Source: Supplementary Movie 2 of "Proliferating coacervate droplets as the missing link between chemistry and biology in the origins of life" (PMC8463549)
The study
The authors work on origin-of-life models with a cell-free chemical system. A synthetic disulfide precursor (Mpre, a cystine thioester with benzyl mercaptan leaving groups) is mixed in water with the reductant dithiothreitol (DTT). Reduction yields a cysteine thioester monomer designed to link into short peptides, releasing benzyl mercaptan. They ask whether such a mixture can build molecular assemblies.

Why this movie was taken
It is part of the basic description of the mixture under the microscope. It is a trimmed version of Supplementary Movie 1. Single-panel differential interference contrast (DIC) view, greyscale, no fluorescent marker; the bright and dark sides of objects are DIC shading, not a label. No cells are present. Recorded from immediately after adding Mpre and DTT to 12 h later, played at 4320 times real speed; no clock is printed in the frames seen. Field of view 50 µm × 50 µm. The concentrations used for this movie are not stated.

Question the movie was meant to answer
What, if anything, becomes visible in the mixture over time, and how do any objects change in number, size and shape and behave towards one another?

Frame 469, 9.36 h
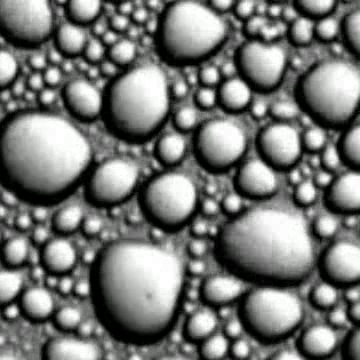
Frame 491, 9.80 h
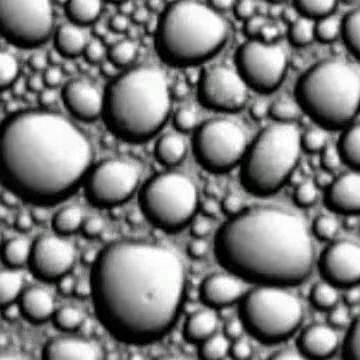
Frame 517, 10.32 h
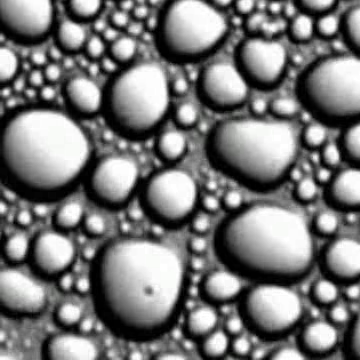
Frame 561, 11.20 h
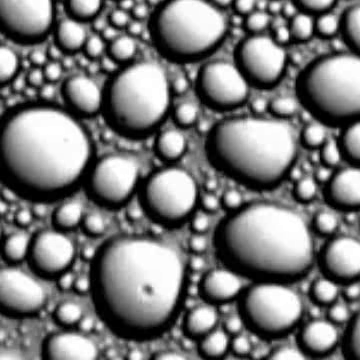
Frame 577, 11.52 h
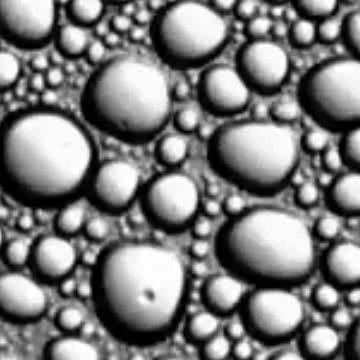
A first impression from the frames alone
An internal inclusion appears after the droplet forms, then becomes larger and darker for hours. The 12 µm droplet shows no clear dot at 8.64 h, a faint dot from 8.88 h, and a distinct pit with a bright side by 12 h. Its DIC relief is opposite to that of the droplets. Fainter specks become visible in two other large droplets from about 10.6 h. A pocket of lower refractive index that gains water, or a second phase separating as the peptide composition changes, would fit. Dust should not develop gradually. Recurrence makes this more than one odd particle, but focus drift could exaggerate the growth. Internal compartments in a peptide and benzyl mercaptan liquid would be notable.

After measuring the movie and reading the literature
Tiny pits grow in larger protocell droplets
In one recording of a cell-free mixture that makes peptide droplets, about a tenth of the larger droplets come to carry small pit-like spots that look less dense than the droplet and grow for many hours almost in place; what they contain, and whether they lie inside the droplet or against the glass, was not tested.

What could not be tested comes first: there is no z-stack, no chemistry of the pits, no second recording and no suitable control. Supplementary Fig. 11 shows droplets made without the ongoing reaction, but too small and at one time only.

In this mixture a cysteine thioester links into short peptides, and droplets condense and fuse. The first reader saw a dot arise inside a large droplet and grow. That is confirmed, but slower than stated. Movie 2 is a crop of Movie 1, whose printed clock is non-linear and ends at 23.08 h, not 12 h. The dot is faint at 7.08 h and is followed for 16 h. Its depth goes from 46 to 174 grey levels and its width from about 0.7 to 1.5-1.9 um.

It is not alone. Detections stand at 25 of 251 droplets over 6 um at 23 h, with false hits and misses both present. To avoid choosing pits by their final look, I took those detected at 10.08 h and followed them forward: 14 of 15 gained contrast, 11 by more than 1.3-fold. Random points inside droplets did not (59 of 109 rose, median 1.02), nor did small droplets (0 of 356 above 1.3-fold). Focus alters how a pit looks but does not explain this.

Relief is opposite to that of large hosts in 5 of 5 hand-chosen pits. Small droplets failed as a sign control (197 of 400 'inverted'), so the claim rests on 251 large hosts. Lower refractive index is the natural reading; water is inferred. In one droplet small pits appear to merge, favouring fluid.

Hosts: one of three stayed at 10.3 um; the others grew to 10.5 and 10.2 um from 9.9 and 9.0. All three pits followed stayed within 0.8 um for 13 h. A free pocket in thin liquid should wander, so these are pinned, perhaps as blisters against the glass, or held in a viscous host. 'Internal' is therefore unproved. Cause is open: trapping at fusion, osmotic swelling or demixing. Growth outlasts the precursor's fall in Fig. 3c (other concentration).

The paper's Fig. 2d shows the dots at 27 h without comment; I found no mention in the text. The nearest paper opened describes osmotic vacuoles in enzyme-cut DNA droplets. What remains new is a slow, nearly immobile version in this peptide system, seen in one recording.

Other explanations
1. Focus or display scaling as the whole cause: 0.03. For: looks flip between stills. Against: 0 of 356 small droplets and 12 of 109 random points exceed 1.3x, versus 11 of 15 pits.
2. Solid dust or precipitate: 0.08. For: immobility of 3 of 3; cystine salts form solids in a related mixture (Supplementary Fig. 4). Against: inverted relief in 5 of 5, gradual growth. A growing low-index solid is not excluded.
3. Small droplet above or below the host, imaged through it: 0.12. For: crowded field, host acts as a lens. Against: small droplets elsewhere show no contrast gain. Not tested in z.
4. Demixed second phase rather than water: 0.12. DIC cannot separate it.
5. Pockets trapped at fusion: possible origin. For: mottling in just-merged droplets. Against as sole cause of growth: the main pit is first seen at 7.08 h, at least 1.5 h after its host's last visible merger, and deepens without another. Not counted over a population.
6. Gas bubble: under 0.05; stronger contrast expected (established optics, not tested).

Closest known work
PMC10275875 (opened in passages), the nearest: in DNA nanostar droplets cut by restriction enzymes, dilute vacuoles appear in certain larger droplets, grow linearly in radius by osmotic pressure, and pop. Same: low-density inclusions, larger hosts, growth. Differs: degradation by enzyme, minutes, popping; here many hours, near-immobile, no popping noticed (not counted). Left as new: only the occurrence and slow growth of such pits in this thioester-peptide and benzyl mercaptan system, mechanism unknown.
PMC9908939 (abstract only): polymer-poor compartments in condensates by arrested phase separation.
PMC10582082 (abstract only): fuelled active droplets becoming liquid shells.
PMC9828839 (abstract only): internal transitions in fuelled peptide coacervates.
PMC8309089 (abstract only): spontaneous water-in-oil emulsification, an ordinary route if the host is oily.
No other paper on this system found.

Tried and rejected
Fixed-window measurement in Movie 2 caught the host edge before frame 469; redone with tracking. First main-pit coordinate in Movie 1 was wrong and measured the rim; redone in a check. Two hand-chosen series are unreliable before about 10 h and 8 h because hosts were merging. Small droplets failed as a relief-sign control. The field detector misses shallow and edge pits and gives false hits. No growth law was fitted. My earlier statement that the host size is flat holds for one of three hosts.

